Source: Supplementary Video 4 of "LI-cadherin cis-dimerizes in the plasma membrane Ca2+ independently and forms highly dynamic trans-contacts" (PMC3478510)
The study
The authors express LI-cadherin, a non-classical cadherin with a short cytoplasmic tail, tagged with fluorescent proteins in cultured cells, and test how it associates, where it sits and how it moves in the plasma membrane with and without extracellular calcium.

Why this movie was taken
It belongs to the photobleaching (FRAP) experiments. Live HEK293 cells at 37 °C express LI-cadherin with YFP on its intracellular C terminus (yellow; brightness reports the amount of unbleached fusion protein). Standard medium was replaced by calcium-free medium with 2 mM EGTA, then part of the labelled membrane was bleached with a laser, typically after 10 pre-bleach scans. Single-panel confocal strip. The matching figure panel is 12.1 µm wide; whether this applies to the movie is not stated, nor is the frame interval. Many frames are repeats. The file has no descriptive caption; identity comes from the text and file order. Whether the membrane is a cell–cell contact site or free surface is not labelled.

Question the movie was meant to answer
How does LI-cadherin-YFP fluorescence along the membrane behave over time after local bleaching when calcium is removed?

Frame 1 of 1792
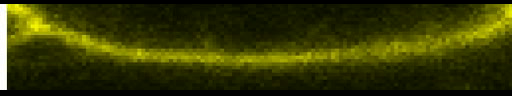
The HEK293 cell holds LI-cadherin-YFP in its plasma membrane, which appears as one continuous, gently curved line with only faint signal on either side, so most of the visible protein is at the surface rather than in internal stores. LI-cadherin spans the membrane once, with a long extracellular chain of cadherin repeats and a short tail. From other work, calcium between the repeats stiffens the chain so that it can bind cadherins on a neighbouring cell, and the tail lacks the catenin-binding region that couples classical cadherins to actin. EGTA should therefore weaken adhesive binding, while any associations within the same membrane could persist.

Bleaching will destroy YFP fluorescence locally without removing the protein. Return of signal would then report unbleached molecules arriving, mainly by lateral diffusion if it fills in from the edges; a lasting gap would mean molecules are held in place.

The membrane still looks unbleached, with no dark gap. LI-cadherin is somewhat uneven along it, strongest at the two ends and weaker and more diffuse partway along. At one end the signal seems to fork, possibly where membranes meet or fold. Calcium removal has not stripped the protein from this membrane, but whether a neighbour is still attached cannot be told.

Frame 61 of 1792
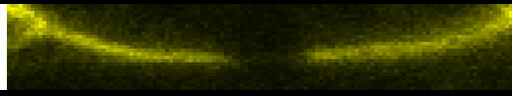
The laser has now destroyed YFP fluorescence in a middle stretch of the membrane, about a fifth of its visible length, leaving the LI-cadherin there invisible but probably still in place. Through the ten scans before this, the membrane kept its course and brightness, so the pool of surface LI-cadherin was steady without calcium and ordinary scanning bleached little of it. The recording's own bleach mark appears on the last of those scans, so the abrupt gap reflects bleaching rather than internalisation or tearing. The faint signal on either side of the gap also darkened, so the bleach reached beyond the membrane line, probably into nearby cytoplasm or out-of-focus fluorescence.

Almost no signal remains within the gap, and both flanks stay bright up to fairly steep edges, with a slight taper. Few unbleached molecules have therefore wandered in yet, which sets the starting point for recovery but does not reveal how mobile the protein is.

The weak point partway along the membrane held its place through the scans before the bleach and lies outside the gap, where the line changes from thin to broader. It may hold less LI-cadherin, or the membrane may tilt there and blur; its finer grain changes from scan to scan, so it is not evidence of stable clusters.

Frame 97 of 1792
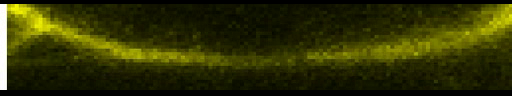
Unbleached LI-cadherin is now moving into the bleached stretch, so at least part of the surface pool is mobile when calcium is removed. The order of refilling points to lateral diffusion: the steep borders softened first, with signal tapering inward from both flanks, and the middle filled last, leaving a dim but continuous line. The membrane just outside the gap dimmed as the inside brightened, as expected if fluorescent molecules spread inward while bleached ones spread outward. The membrane kept its course, so the gap did not close by the membrane being pulled together.

Vesicle delivery would more likely add signal in spots or without regard to the edges, and no such spots persist. Some YFP recovering from a reversible dark state could contribute, but would not by itself explain the edge-first pattern.

The middle remains clearly dimmer than the flanks, so recovery is incomplete; whether the shortfall is slow diffusion or a held fraction cannot be judged yet.

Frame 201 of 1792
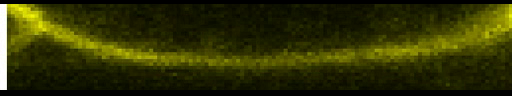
LI-cadherin keeps exchanging between the bleached stretch and its flanks, and the fluorescent and bleached molecules are increasingly intermixed. The last fairly sharp border, on one side of the gap, disappeared early in this interval. After that the middle gained signal only gradually, leaving a broad dip with no clear edges. Such slowing is expected of diffusion, because net inflow falls as the difference in fluorescent protein between flank and centre shrinks, even though individual molecules probably move as fast as before.

A substantial share of LI-cadherin is therefore not held in place without calcium, but this condition alone cannot show whether calcium would restrain it. The centre is still clearly dimmer than the membrane farther out, at about three-fifths of its level. It was only a few per cent dimmer before the bleach, so most of this shortfall is unfinished mixing or a slower or held fraction, not an original lack of protein.

The bright fork only flickers between scans, with no clear loss or gain, so LI-cadherin or folded membrane stays concentrated there while the stretch beside it refills.

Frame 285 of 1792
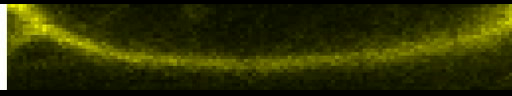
LI-cadherin is still mixing along this membrane, but slowly. The formerly bleached middle, already a continuous line, gains a little more signal over these scans, a drift visible only when many scans are compared because each step is no larger than the flicker. The bright shoulder beside it fades toward the level of the middle, which fits late-stage exchange of fluorescent for bleached molecules. Repeated scanning could also contribute, though it cost no measurable signal in the ten scans before the bleach.

Relative to the flanks, roughly four-fifths of the loss has now been made good. A large, tightly held fraction within the bleached stretch is therefore unlikely, but a smaller one cannot be excluded. The bleach also destroyed part of the fluorescent pool, so full recovery is not expected, and flanks dimmed by incoming bleached molecules make the relative recovery look somewhat fuller than it is.

A faint patch appears on the concave side of the membrane, possibly a vesicle carrying LI-cadherin. It moves farther from the line and is not seen joining it, so it gives no support for vesicle delivery. The fork persists, very slightly dimmer, much as the flanks are.

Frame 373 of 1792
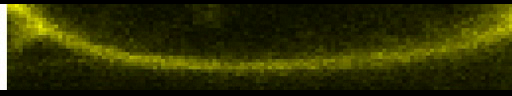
LI-cadherin along this membrane is close to a steady state but not quite at one. The formerly bleached middle creeps up by a few per cent while the membrane farther out dims slightly, so fluorescent molecules are probably still moving inward and bleached ones outward. As the mix evens out, the same continual swapping of molecules leaves less and less change to see.

The line remains brighter toward both ends, and this gradient is steeper than before the bleach, when the middle was nearly as bright as its flanks. Part of it is therefore unfinished mixing, depletion of the middle or a small held fraction, and not only the original distribution of protein. The fork stays bright, its brightest points shifting between scans. The membrane shifts slightly sideways but keeps its shape. Even the distant membrane is nearly a fifth dimmer than at the start; bleached molecules spreading from the gap and scanning probably explain much of this, although slow loss of LI-cadherin from the surface is not excluded.

The faint patch away from the membrane recurs across these scans with only a small sideways shift. That makes a real internal structure, possibly an endosome, more likely, but it never approaches the membrane.

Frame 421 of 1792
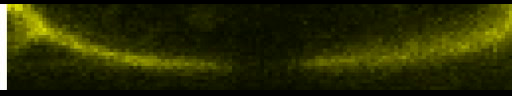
The middle of the membrane has abruptly lost its LI-cadherin-YFP fluorescence again, because the laser has destroyed the YFP a second time. The line stayed continuous through the preceding scans, then vanished between one scan and the next over much the same stretch, while both flanks kept their course and brightness. The recording's bleach mark appears on the scan just before, as it did before the first gap. Internalisation or tearing would hardly be so sudden and local, and the faint signal around the gap darkened too. LI-cadherin probably remains there, unseen.

This is a new bleach of the same cell, not the first one shown again: the flanks are about a fifth dimmer than at the first gap, the membrane has shifted slightly, and the faint patch on its concave side stays in the same place across the bleach. The scans leading up to it were therefore true late recovery.

This bleach hits molecules that had diffused in. Any held molecules from the first bleach are already dark, so the second recovery should be more complete relative to its own starting level.

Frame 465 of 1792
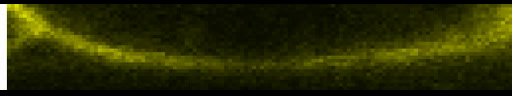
Unbleached LI-cadherin is again spreading into the dark stretch from both sides, so much of the surface pool still moves laterally without calcium. The steep borders softened first, a faint thread then bridged the gap, and the line became continuous but dim in the middle. Most of the visible filling came early and the gain per scan has already fallen, as expected when the difference in fluorescent protein driving net inflow shrinks. The membrane just outside the gap dimmed as the inside brightened, and no bright spot appeared in the gap to suggest vesicle delivery. The fork dimmed slightly.

The centre remains dimmer than its flanks, so it is too early to say whether this recovery is more complete than the first. The order and pace match the earlier refilling, with about two-fifths of the relative loss restored within the first handful of scans. Because this is a second bleach of the same site, that match means the mobility of LI-cadherin has not visibly changed between the two bleaches. It is a repeat on one membrane, not evidence from another cell.

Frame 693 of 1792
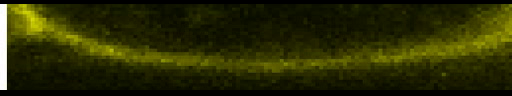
LI-cadherin goes on mixing between the bleached stretch and its flanks, so this recovery too slows toward a plateau without calcium. The dim centre gained most over the first half of the interval and then crept up. The membrane just beside the old borders, which had dimmed at first, brightened again, while the brighter shoulder farther out on one side faded. The deficit of fluorescent molecules is thus spreading outward and becoming shallower, as lateral redistribution predicts, although scanning may have bleached some YFP too.

The centre now roughly matches the membrane immediately beside it, so most LI-cadherin here is probably mobile and any held fraction is probably small. It still lies well below the more distant membrane, so mixing over the longer distance is unfinished. The ends and fork stay brighter, which partly reflects local protein density or membrane geometry, although the fork too has dimmed somewhat.

No persistent spot joins the refilling line, so vesicle delivery remains unsupported.

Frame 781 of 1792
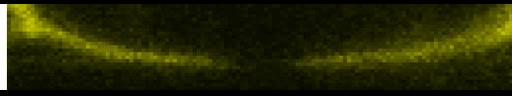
LI-cadherin in the middle of the membrane has gone dark for a third time, through laser destruction of its YFP rather than removal of protein. The line was continuous until the preceding scan, which carries the bleach mark, then vanished over nearly the same stretch together with the faint signal around it, while the flanks kept their course and brightness.

The repeated bleaches are drawing down a shared pool of fluorescent molecules. Just before this gap the middle had about two-thirds of the brightness it had before the first, and the fork and the membrane farther out are also clearly dimmer. Each bleach destroys molecules that had diffused in, and the loss then spreads along the membrane. That the flanks share in it is itself evidence that LI-cadherin exchanges over much of the visible line, although scanning contributes too.

The centre became slightly fuller in the scans before this loss, so late recovery was still under way. Relative to its own start, the second recovery was a little more complete than the first, as expected if some molecules held since the first bleach were already dark, although slow mixing could give the same result.

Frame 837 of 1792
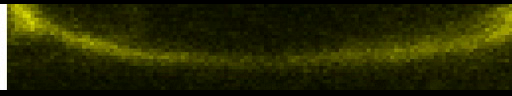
LI-cadherin is again spreading along the membrane into the bleached stretch, and the shape of the refilling says how. The gap becomes shallower and also wider: the flanks, bright right up to steep edges after the bleach, lose signal next to the gap while a faint thread bridges its middle and slowly brightens. A dip that broadens as it fills is what lateral diffusion predicts, with unbleached molecules moving in and bleached ones moving out. Vesicle delivery or YFP recovering from a dark state would instead tend to fill the gap without dimming its borders. A transmembrane protein also cannot simply exchange with a soluble cytoplasmic pool.

The bridging came quickly and the later gain is slow, leaving the centre still dimmer than its flanks. Farther out, the membrane and fork only flicker, so the redistribution remains local so far.

The sequence closely matches both earlier refillings although the membrane now carries less fluorescence. Repeated laser exposure has therefore not visibly slowed LI-cadherin at this site.

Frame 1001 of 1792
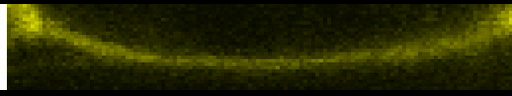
LI-cadherin is evening out along the membrane: unbleached molecules keep entering the bleached stretch while bleached ones leave, and this exchange has turned a clear dip into a shallow one. The thin, broken centre became continuous early in the interval, then brightened only in small steps barely above the flicker. The membrane just beside the old borders, dimmed by the first outflow of bleached molecules, brightened again as supply from farther out caught up. The centre stays dimmer than the outer membrane, so a small held fraction remains possible.

A compact bright spot, probably a vesicle carrying LI-cadherin, comes up to the concave face of the membrane well away from the bleached stretch. It lies against the line for a few scans, slides along it, then leaves into the space beside it and is gone. The membrane keeps no extra brightness where it touched, so contact is seen but lasting delivery of protein is not. It is also too far from the gap, and too late, to explain the refilling.

The fork's bright points only flicker.

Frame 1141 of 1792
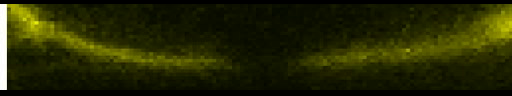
LI-cadherin first stays near its late-recovery level, with the centre gaining only slightly, then the middle of the membrane abruptly loses YFP fluorescence while the flanks and fork remain bright. The bleach mark on the preceding scan identifies this fourth gap as another laser bleach of the same stretch.

The third recovery regained about four-fifths of the signal its own bleach had removed, and more when compared with the slowly fading flanks. Most LI-cadherin here is therefore mobile without calcium. The middle nevertheless stands well below its original level, because each bleach destroys more of the fluorescent pool available to refill it.

A faint patch lies against the concave face of the membrane and travels along it toward the bleached stretch over many scans. It could be a vesicle drifting beside the membrane or a small fold in it. It remains a separate bulge and the line beneath gains no lasting brightness, so delivery remains unsupported.

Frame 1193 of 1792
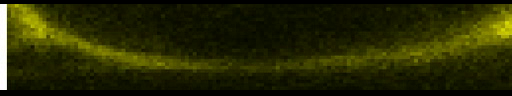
LI-cadherin is spreading back into the bleached stretch, and most of the visible change comes early. The borders first taper inward, a faint thread then bridges the dark middle, and later scans make that thread more continuous, with only small gains in brightness. The bright membrane beside the gap dims slightly over the same scans, as expected when fluorescent and bleached molecules trade places by lateral diffusion. The centre remains the dimmest part. The fork changes little, while the broad far end brightens as the membrane there changes shape, so more membrane or protein has probably come into view.

This mobility does not mean that LI-cadherin moves as single molecules. From other work, diffusion in a membrane depends only weakly on the size of a small protein complex (PMC6023006), so pairs or small clusters within one membrane could survive calcium removal and still refill the gap. What the refilling argues against is most of the protein being firmly anchored.

The order matches the earlier refillings. As a fourth bleach of the same site, it shows that the behaviour is reproducible on this membrane.

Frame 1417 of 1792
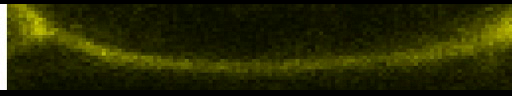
LI-cadherin has again blended across the former bleach borders, mostly in the first half of the interval. The thin, dim centre gained signal and became an even line, and the membrane just beside it recovered from its early dimming; later scans still add a little.

The shape of what remains is informative. Molecules held in place would preserve the bleach pattern, leaving a dip with the gap's original borders. Instead, signal falls gently from the brighter ends to the centre, with no step where those borders were. This fits a mostly mobile pool still mixing. The fall is steeper than before the first bleach, so repeated depletion has deepened it, and more protein or folded membrane at the ends explains only part. A small held fraction could hide in the noise.

A compact bright spot, possibly a vesicle carrying LI-cadherin, appears away from the membrane near one end, stays for about five successive scans with a small shift, then leaves the field. It lies far from the refilling stretch and is not seen fusing, so it does not explain the recovery. The fork only flickers, while the broad far end fades somewhat from its earlier peak.

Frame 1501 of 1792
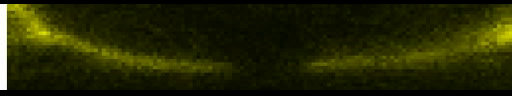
LI-cadherin in the middle of the membrane loses its YFP fluorescence between one scan and the next, while the flanks and fork keep their brightness and course. Again this is photodestruction of YFP, not removal of protein: the bleach mark appears on the preceding scan, and the gap covers nearly the same stretch as the four before it.

The scans before this gap were late recovery from the fourth bleach, with the centre barely changing. That recovery restored well over four-fifths of what the bleach had removed, so most LI-cadherin is mobile without calcium and any held fraction is small. The centre is nevertheless at little more than half its brightness before the first bleach, and the membrane farther out has lost about a third, so successive bleaches and scanning are using up the fluorescent pool.

That the gap keeps refilling at all implies a large reservoir. The visible line is only a slice through the cell's membrane, which continues beyond both ends and probably above and below the focal plane, so each bleach removes only part of the molecules able to replace those destroyed.

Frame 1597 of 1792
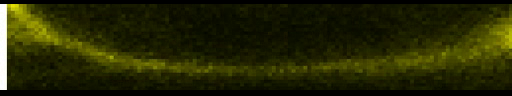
LI-cadherin is refilling the bleached stretch from both sides, and the dip stays centred where the gap was. Both borders taper inward and a faint thread spans the middle; the line then becomes continuous but dim, and later scans add only small gains. Because the dimmest point does not shift along the membrane as it fills, a steady one-way flow of membrane or directed transport along it is unlikely. Random diffusion, with unbleached molecules entering across both borders and bleached ones leaving, explains this better, and the slight dimming of the membrane beside the gap agrees with it.

The centre is still clearly dimmer than its flanks, so mixing is unfinished. The fork changes only by flicker. The broad far end fades, while the membrane there shifts sideways, so a change in how much membrane lies in view is a likelier cause than drainage into the distant gap.

This is the fifth bleach of one site, and LI-cadherin still moves in promptly, which supports substantial mobility without calcium. Whether calcium would slow it needs the matching recording in calcium.

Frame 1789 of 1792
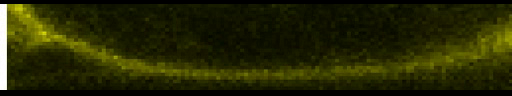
LI-cadherin continues the slow, late part of its mixing. The dim centre becomes a more even line early in the interval and keeps gaining signal in small steps almost to the last scans, and the membrane just beside it brightens too. Only a gentle fall in signal from the ends remains, with no step at the old bleach borders. Individual molecules probably keep diffusing, but the mix is becoming too even for that to show.

Relative to its own start, this fifth recovery is at least as complete as the earlier ones, which supports a mostly mobile pool without calcium. The absolute level is far lower: the centre ends at about half its brightness before the first bleach, because much of the fluorescent pool has been destroyed. A small fraction held since the first bleach would already be dark and would not show in this recovery.

The middle of the membrane bows very slightly further while the ends stay put, a shift too small to explain the refilling. The fork changes little, and the broad far end goes on fading.

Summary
LI-cadherin-YFP sits in the HEK293 plasma membrane without calcium (frame 1). After ten steady scans the laser destroys YFP in about a fifth of the visible line (frame 61), leaving bleached protein probably in place. Unbleached molecules then spread in from both sides: borders soften first, a faint thread bridges the gap (by frame 97), and inflow slows as mixing evens the line (frames 201–373). The same site is bleached again at frames 421, 781, 1141 and 1501, and refills each time.

These are five real bleaches in one continuous recording. A bleach mark precedes each gap, scan noise never repeats, and the membrane shifts and dims from round to round. Before successive bleaches the centre falls from full brightness to about 73, 69, 60 and 54% of its first level, and the membrane farther out loses about a third by the last. The scan interval is unknown, so times are frame numbers only (one scan lasts six frames).

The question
After local bleaching without calcium, LI-cadherin-YFP fluorescence drops almost to background in the gap, returns quickly at first from both edges (97, 465, 837, 1193, 1597), then slows toward a nearly even line (373, 693, 1417, 1789). About half of each eventual gain comes within roughly six to nine scans, with no clear slowing from bleach to bleach. By the end of each round the centre regains about 65% of its lost signal after the first bleach and 77–89% after later ones; compared with the fading flanks, about 80% rising to nearly all. Edge-first filling, widening of the dip and dimming of adjacent membrane point to lateral diffusion of a largely mobile pool. Lasting vesicle delivery is not seen.

These percentages use the brightness of a compressed video, and flanks dimmed by incoming bleached molecules make the relative figures look fuller. Without a time scale there is no diffusion rate, and single molecules cannot be told from small complexes. Another bleaching recording from the study, possibly the calcium counterpart but unlabelled, recovers less in the same number of scans (about half after 45–50, against about four-fifths here, both after the first bleach and relative to flanks). That hints at a difference, but neither its condition nor its scan interval is known.

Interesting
First, the middle ends dimmer relative to its flanks than it began: nearly equal before the first bleach, about seven-tenths before the fifth. Slow supply from distant membrane, local depletion or a small held fraction could explain this. The deficit is clear, its cause is not. One bleach followed for much longer would separate slow mixing from a true held fraction.

Second, the membrane moves as a whole, one way until about frame 421, partly back by about 870, then farther by the end. Both ends move too, so this is mostly a shift with little extra bowing. Cell rounding or weakened attachment after EGTA could cause it, as could stage drift. Unbleached neighbouring cells, imaged with a membrane dye, would test it.

Third, bright spots move near the membrane. One lies against it for a few scans and leaves without lasting brightening (895–925), and a fainter patch travels along it (1009–1135). They could be endosomes carrying LI-cadherin, but I am unsure. Surface-labelling LI-cadherin, with and without an endocytosis inhibitor, would show whether they arise from the surface.

